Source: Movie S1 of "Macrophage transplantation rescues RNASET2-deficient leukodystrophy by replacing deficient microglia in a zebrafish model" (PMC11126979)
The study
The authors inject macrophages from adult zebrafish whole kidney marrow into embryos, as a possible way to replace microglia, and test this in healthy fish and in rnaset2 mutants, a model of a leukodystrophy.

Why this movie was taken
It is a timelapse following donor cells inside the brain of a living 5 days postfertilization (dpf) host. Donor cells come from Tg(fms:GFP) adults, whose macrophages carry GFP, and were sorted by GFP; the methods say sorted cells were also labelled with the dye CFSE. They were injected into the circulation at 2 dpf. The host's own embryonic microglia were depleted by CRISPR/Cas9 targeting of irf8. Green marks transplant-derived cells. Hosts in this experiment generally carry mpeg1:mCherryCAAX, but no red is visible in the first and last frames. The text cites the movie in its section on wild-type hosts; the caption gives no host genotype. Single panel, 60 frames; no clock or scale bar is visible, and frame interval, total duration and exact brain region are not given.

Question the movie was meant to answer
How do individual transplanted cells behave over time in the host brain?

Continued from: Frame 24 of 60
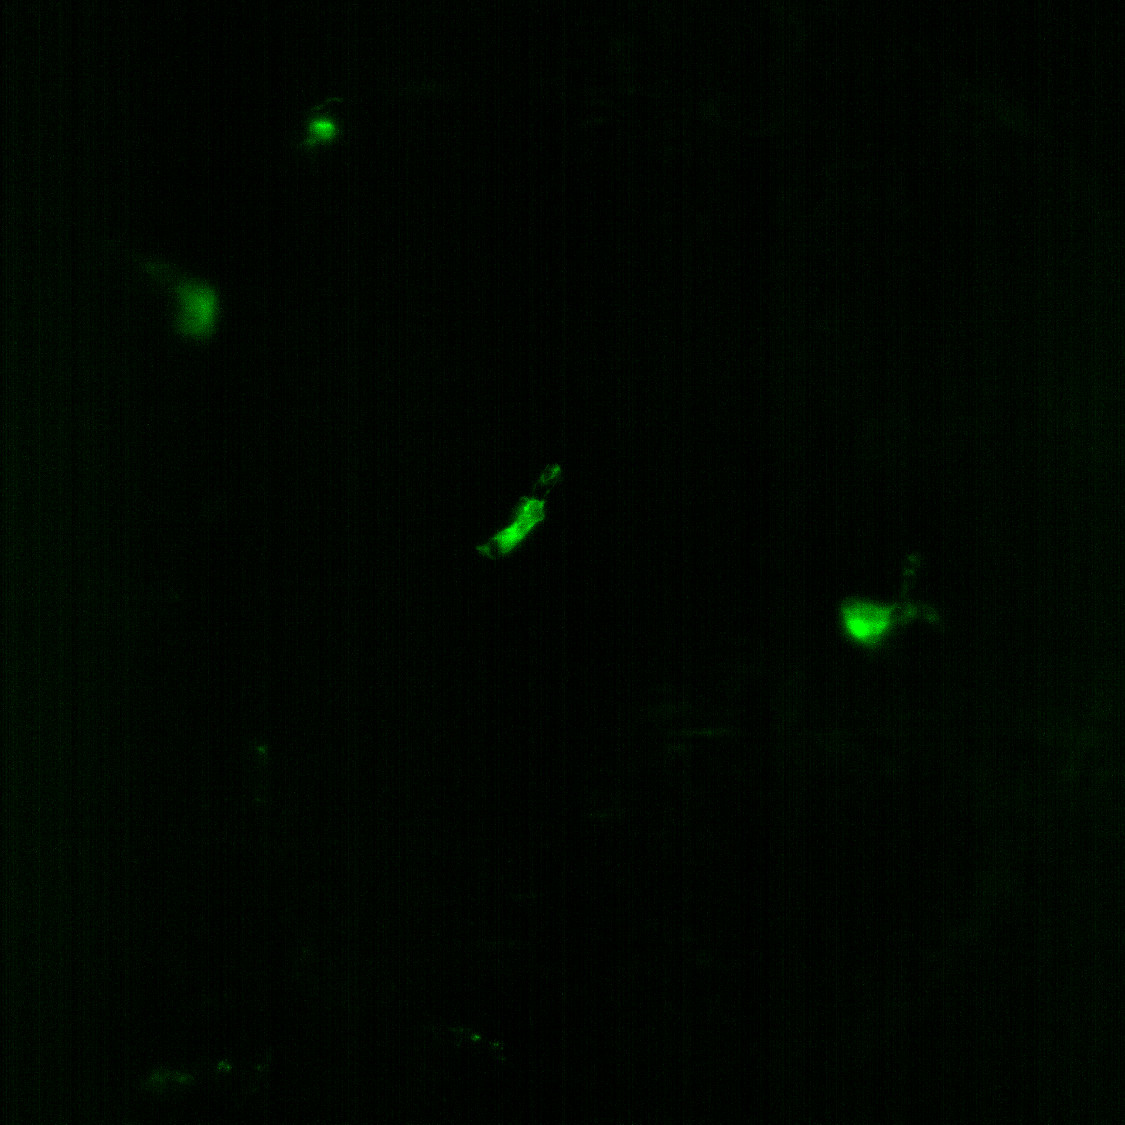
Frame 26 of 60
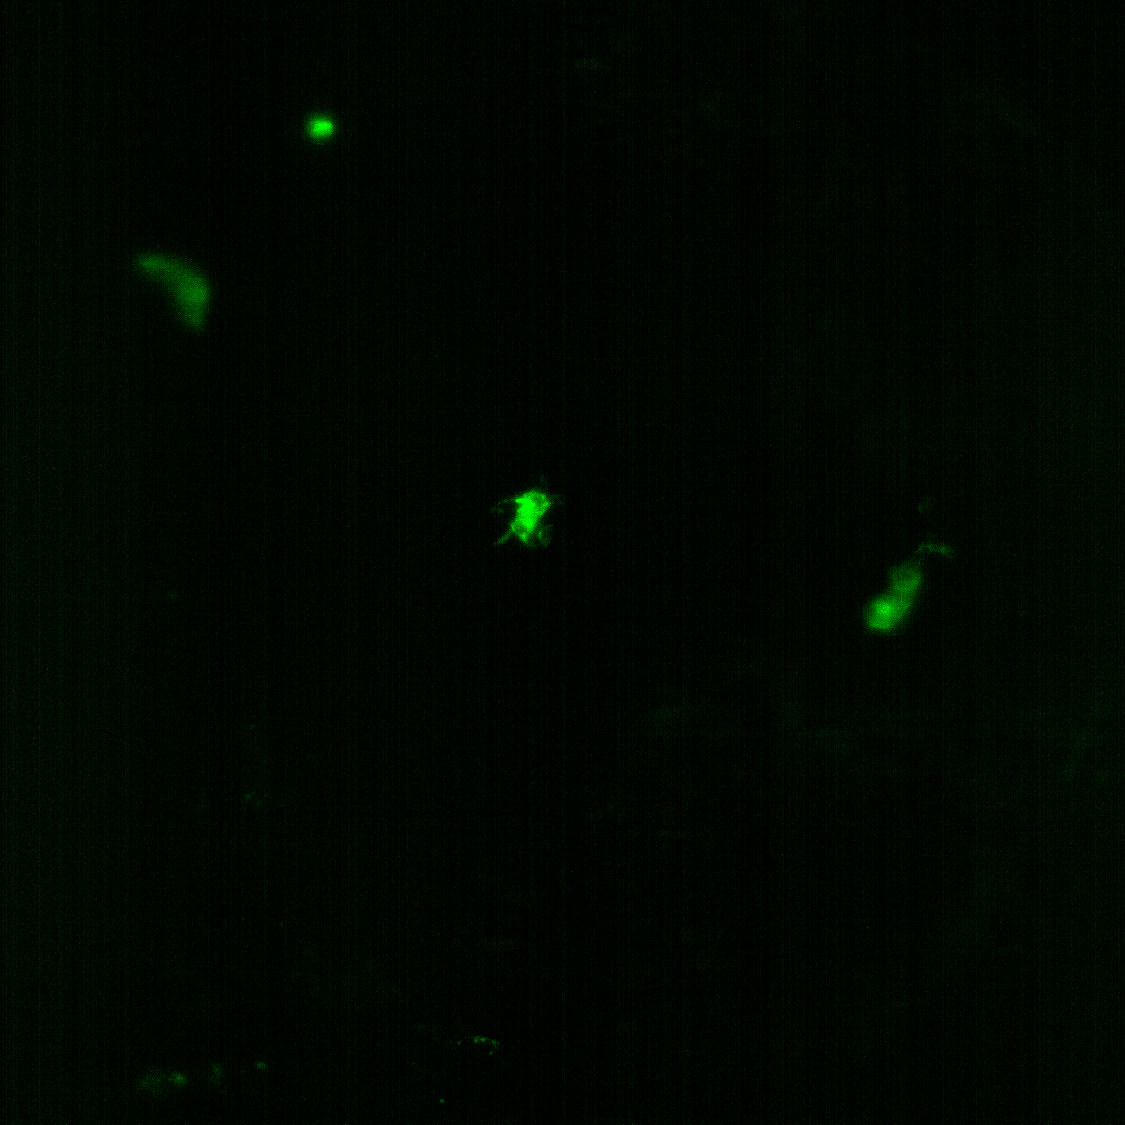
The donor cells appear to alternate between reaching in one direction and probing in many. The compact cell ends its move: over frames 25 and 26 it shortens into a compact body with thin arms on several sides, keeping its new site rather than returning. Its leading process is withdrawn, and the dark, rimmed spaces at its ends do not persist as recognisable compartments, which favours folded membrane over vacuoles there.

The fringed cell does the reverse. In frame 25 its body spreads into the base of its forked process, and by frame 26 a second lobe has filled along one branch, with a fine process ahead. Its rear has advanced by part of a body width, so it is probably beginning to migrate, cytoplasm following the chosen branch as the other is lost.

The tapering cell's sideways process thickens and bends the cell while its rear largely holds, supporting a turn over a mere pause. The upper cell again loses visible processes without moving, or they left focus.

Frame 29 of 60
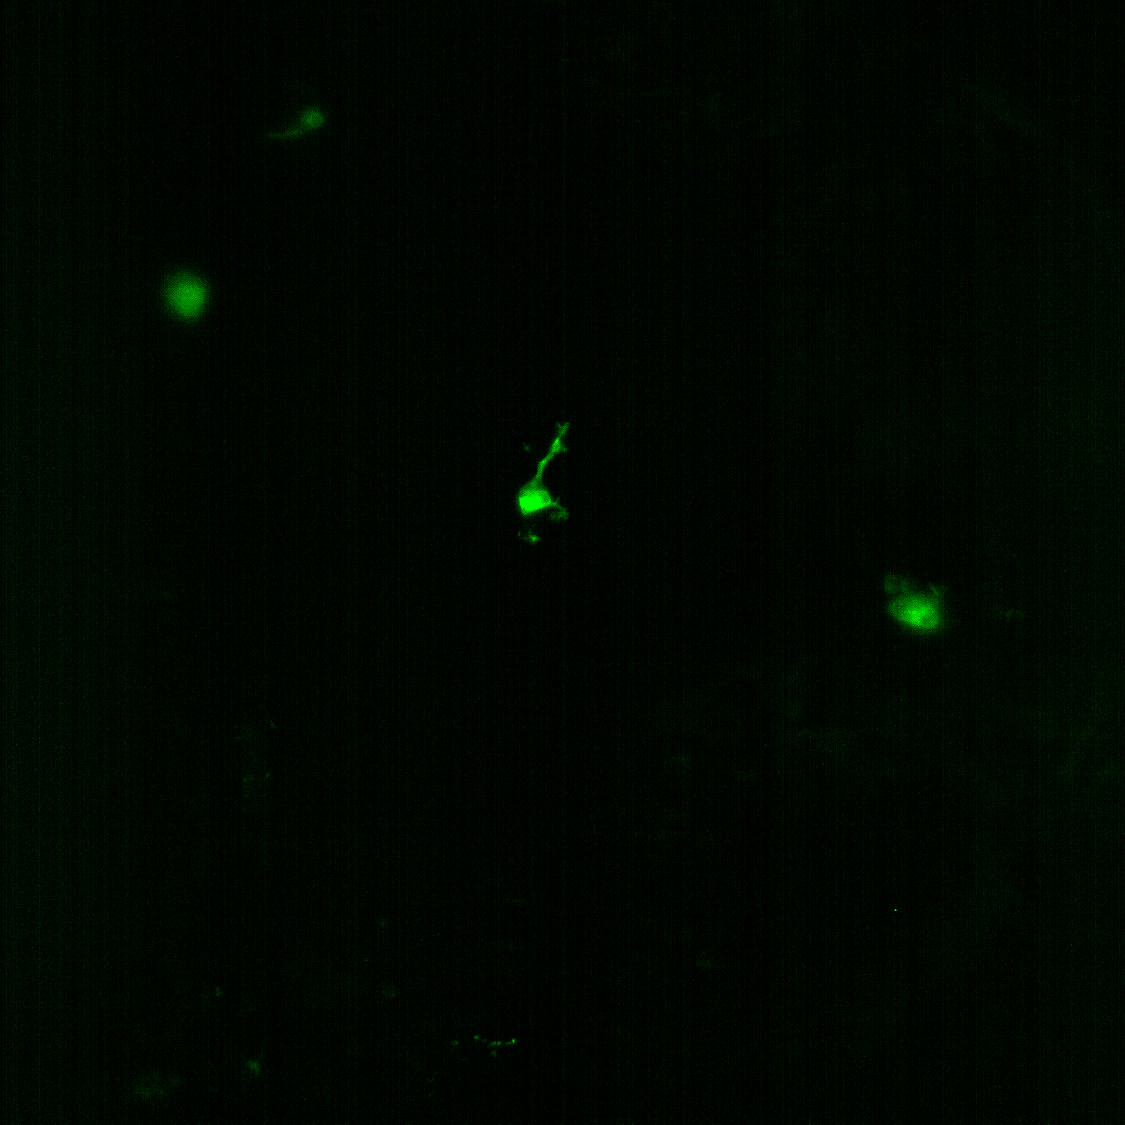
The donor cells keep choosing new directions and rarely follow the old ones. The fringed cell abandons its second lobe: the lobe narrows in frame 27 and is gone by frame 28, when a blunt projection appears on another side. By frame 29 the main body has shifted about half a body width that way, leaving a faint lobe behind. So my suggestion that it was migrating along a chosen branch looks wrong; it probably repolarised. Faint flecks lie farther out on that side, detached from the cell. Similar ones came and went there from frame 16, so they could be tips of thin processes or part of another donor cell mostly out of focus.

The compact cell swaps many arms for a few. It withdraws most of them in frame 27, then in frame 28 sends out a beaded process, a thin, faint arm on another flank and a short side arm. By frame 29 the thin arm is no longer visible, while the beaded process has become a slender, fork-tipped one about two body widths long. The body moves only slightly toward it, so this looks like directed probing.

The tapering cell withdraws its bent extension and rounds up in place, so the turn I proposed was not completed. The upper cell regrows a tapering process, confirming that its rounding was temporary.

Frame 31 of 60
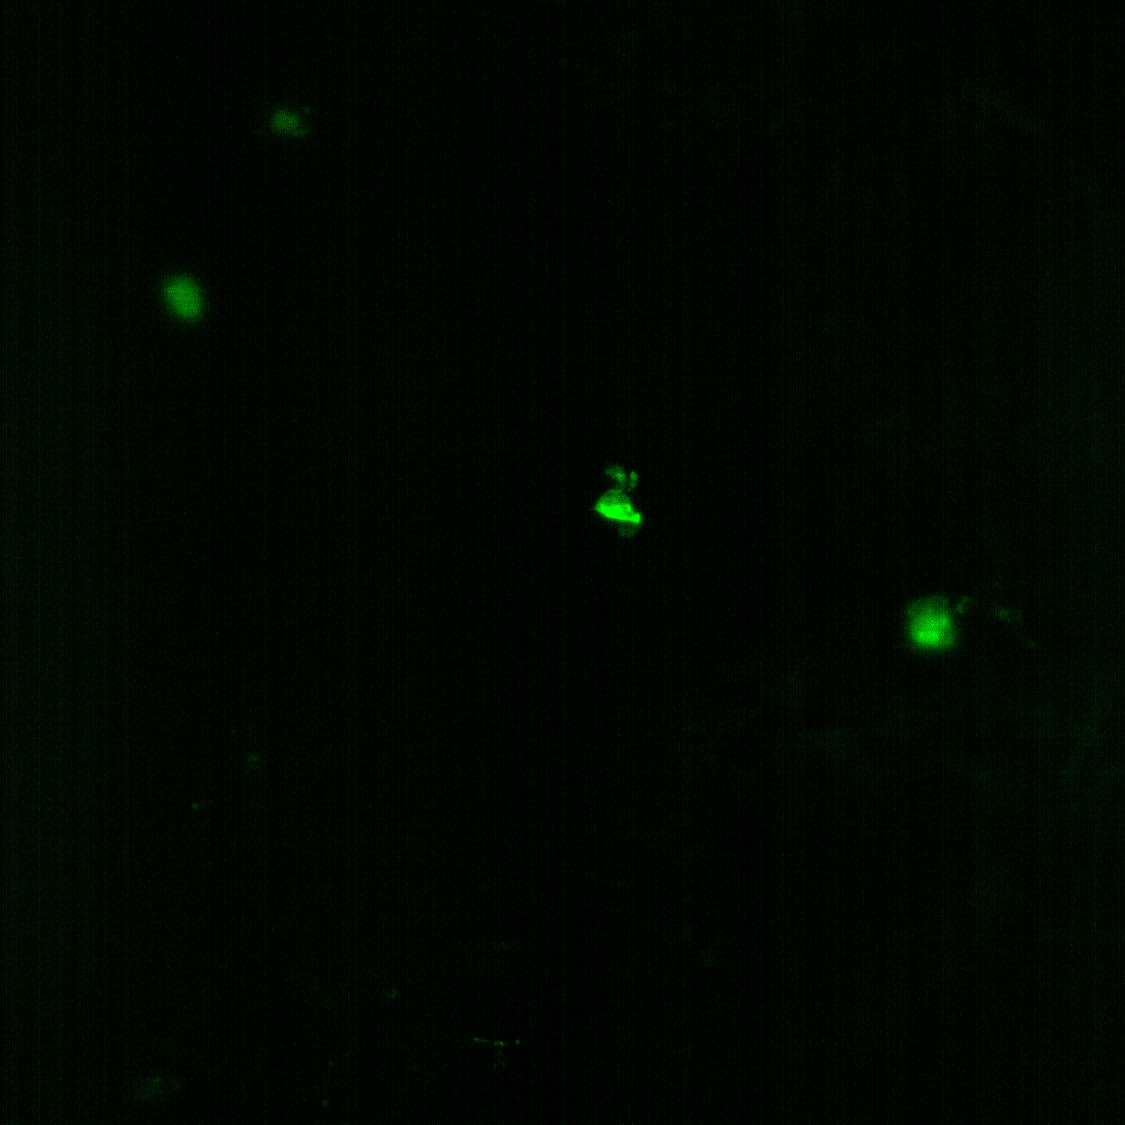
The compact cell makes its fastest move so far, ignoring the long process I was watching and returning to a direction it had briefly probed. By frame 30 that long, fork-tipped process is almost gone, which fits a probe. A thick process with a frilly tip now extends on the side arm's flank, reaching about where the thin arm of frame 28 had ended, while the body holds still. By frame 31 the body has jumped about two body widths to around that tip, leaving no visible tail and already bearing new lobes. The tip probably anchored, then rear contraction drove the nucleus and cytoplasm forward.

The upper cell, only creeping in earlier notes, also moves about one body width into its tapering process by frame 30, dimming as if it changes depth. So my remark that cells rarely follow their processes was too strong.

The fringed cell loses its trailing lobe and edges further toward its new side, where more flecks appear. They could be a thin process partly out of focus, or another donor cell, because a gap still separates them from the process the cell extends. The tapering cell stays rounded, slightly oval, in place, so movement remains individual.

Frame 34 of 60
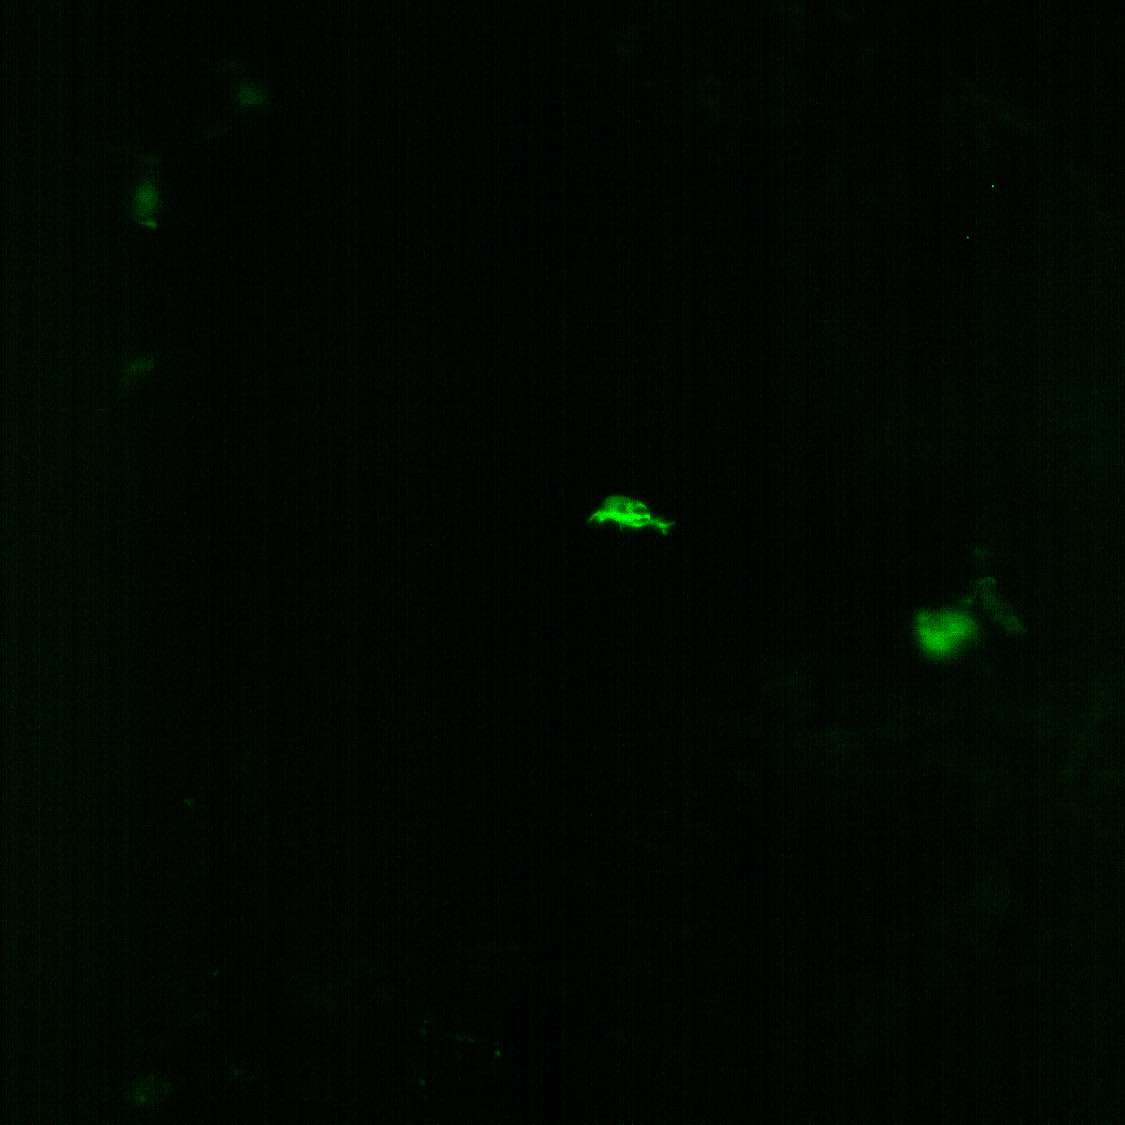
The tapering cell appears to divide, which would make the donor cells a population that can expand in the brain as well as survey it. It stays rounded at frame 32, becomes two adjacent, smaller bodies of near-equal brightness by frame 33, and by frame 34 these lie several body widths apart, one with a bright spot on the side facing its partner. The rounding I read as an abandoned turn was therefore probably mitotic, followed by actomyosin-driven cytokinesis and quick daughter dispersal. Without a chromosome marker, two overlapping cells separating remains possible. The cell had already lost about half its signal by frame 32, before the split, and the two bodies in frame 33 together hold about a third of the signal at frame 30. Sharing cytoplasm cannot explain that; a change of depth probably does. In larval zebrafish, microglia themselves proliferate (PMC6451432), and an emptied niche may favour this.

The flecks near the fringed cell become a broad, angled sheet by frames 33 and 34. The cell reaches toward it and overlaps it by frame 34, while its body barely advances, so the sheet could be the cell's own extension or a second donor cell coming into focus. The compact cell pauses after its jump, withdrawing its lobes and flattening between two opposing arms. The upper cell drifts onward and dims, perhaps changing depth too.

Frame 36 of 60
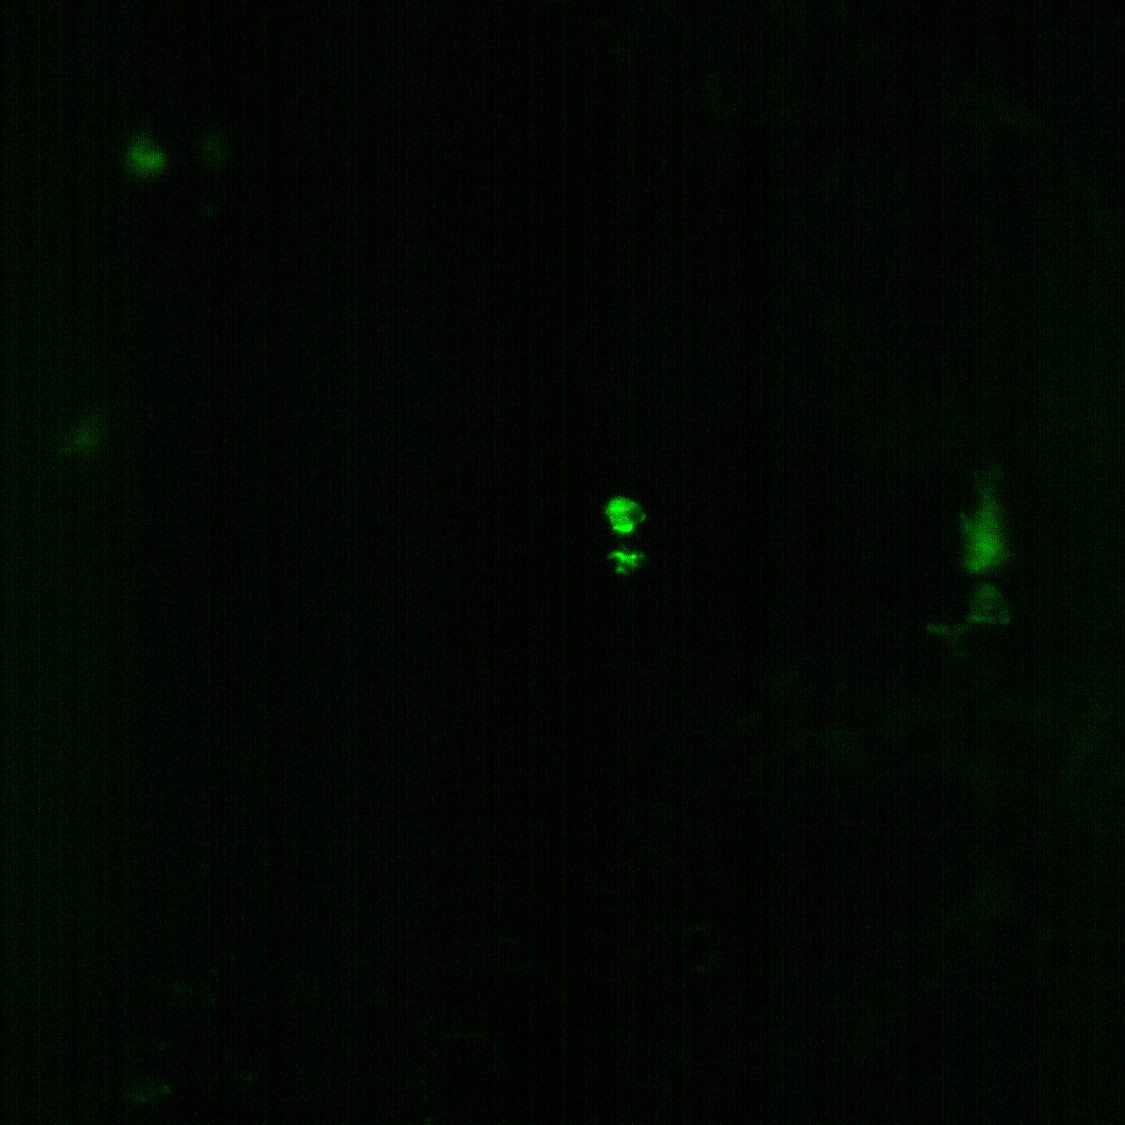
The fringed cell is now migrating. Its body lengthens in frame 35 and by frame 36 lies about two body widths away, tapering at the front, so cytoplasm has probably flowed into a forward extension as the rear detached. The broad sheet stays behind, now apart from the body and bearing a side process that reaches about where the body's rear had been. The detached flecks that came before it favour a second donor cell, but it could still be a trailing piece whose connection lies out of focus.

The compact cell gathers its arms around a dark centre in frame 35, then appears as a rounded body with a smaller, lobed piece beside it. The body holds its site and no mitotic rounding was seen, so an extension with an unresolved neck seems likelier than division, though division or fragmentation remain possible.

The tapering cell's presumed daughters keep separating, confirming two independently moving bodies but not their origin. The upper cell moves toward one of them and stays dim.

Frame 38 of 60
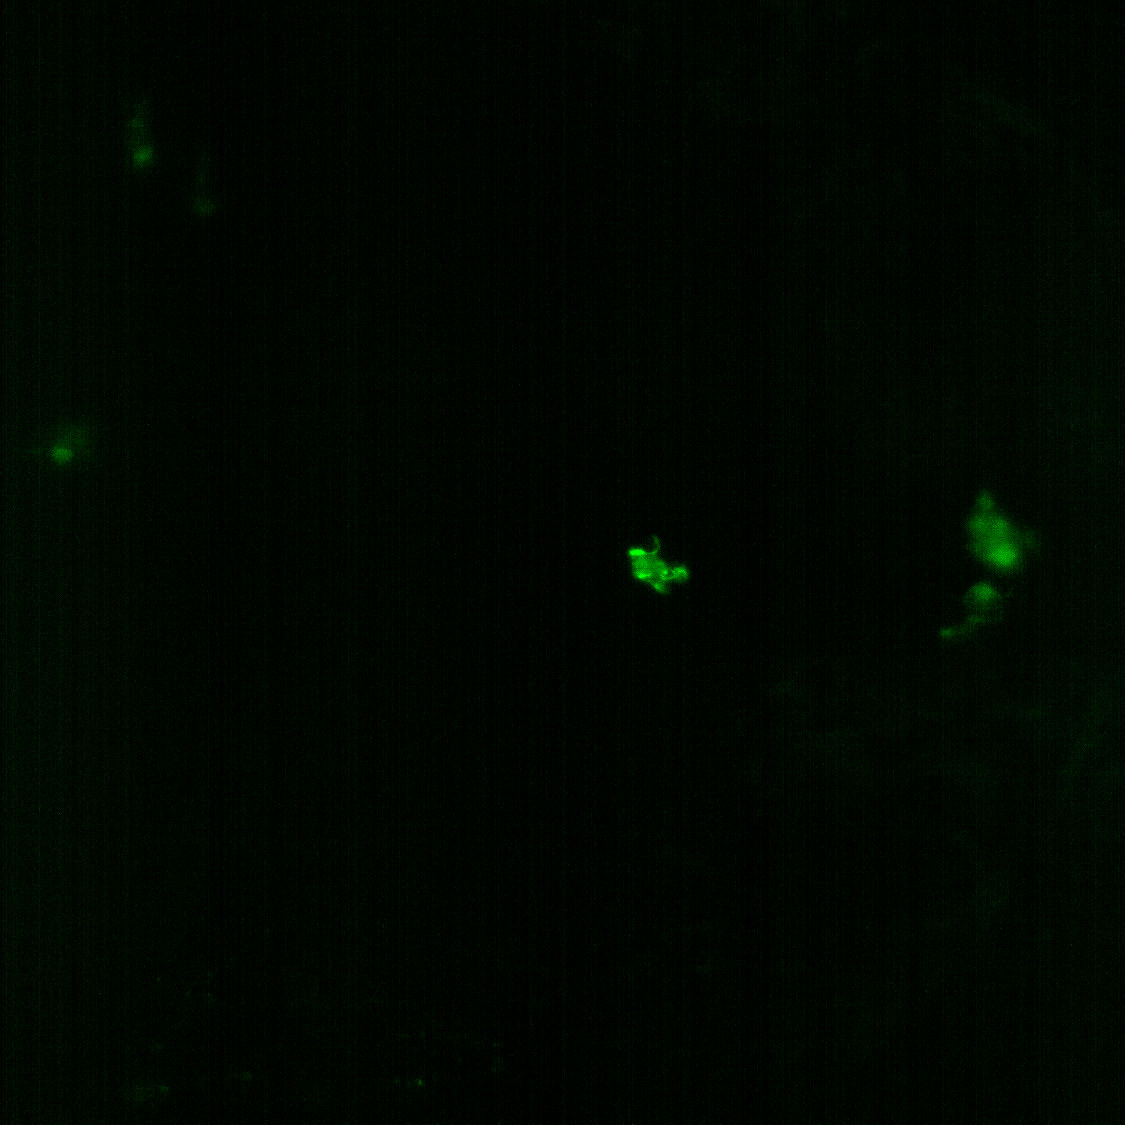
The compact cell was moving, not dividing. By frame 37 its rounded body has left its old site and one branched cell occupies the place of the lobed piece, with a fan of arms on one side. That piece was therefore probably its leading extension, joined by a neck too thin to resolve, and rear contraction drove the body through. By frame 38 the cell withdraws most arms, edges a little toward that side, and keeps a hooked process and a small rimmed loop; no cargo is visible.

The fringed cell halts, shortening its tapered front into a broad body with a small knob ahead. The sheet behind it keeps its place, rounds partly and bends its own process, supporting a second donor cell rather than a trailing fragment.

The dim cell beside one presumed daughter, probably the upper cell, also shifts more than a body width to where a faint spot lay in frame 36, again suggesting reach, then translocation. That daughter lengthens; the other gathers a bright knob on its outer side and edges that way.

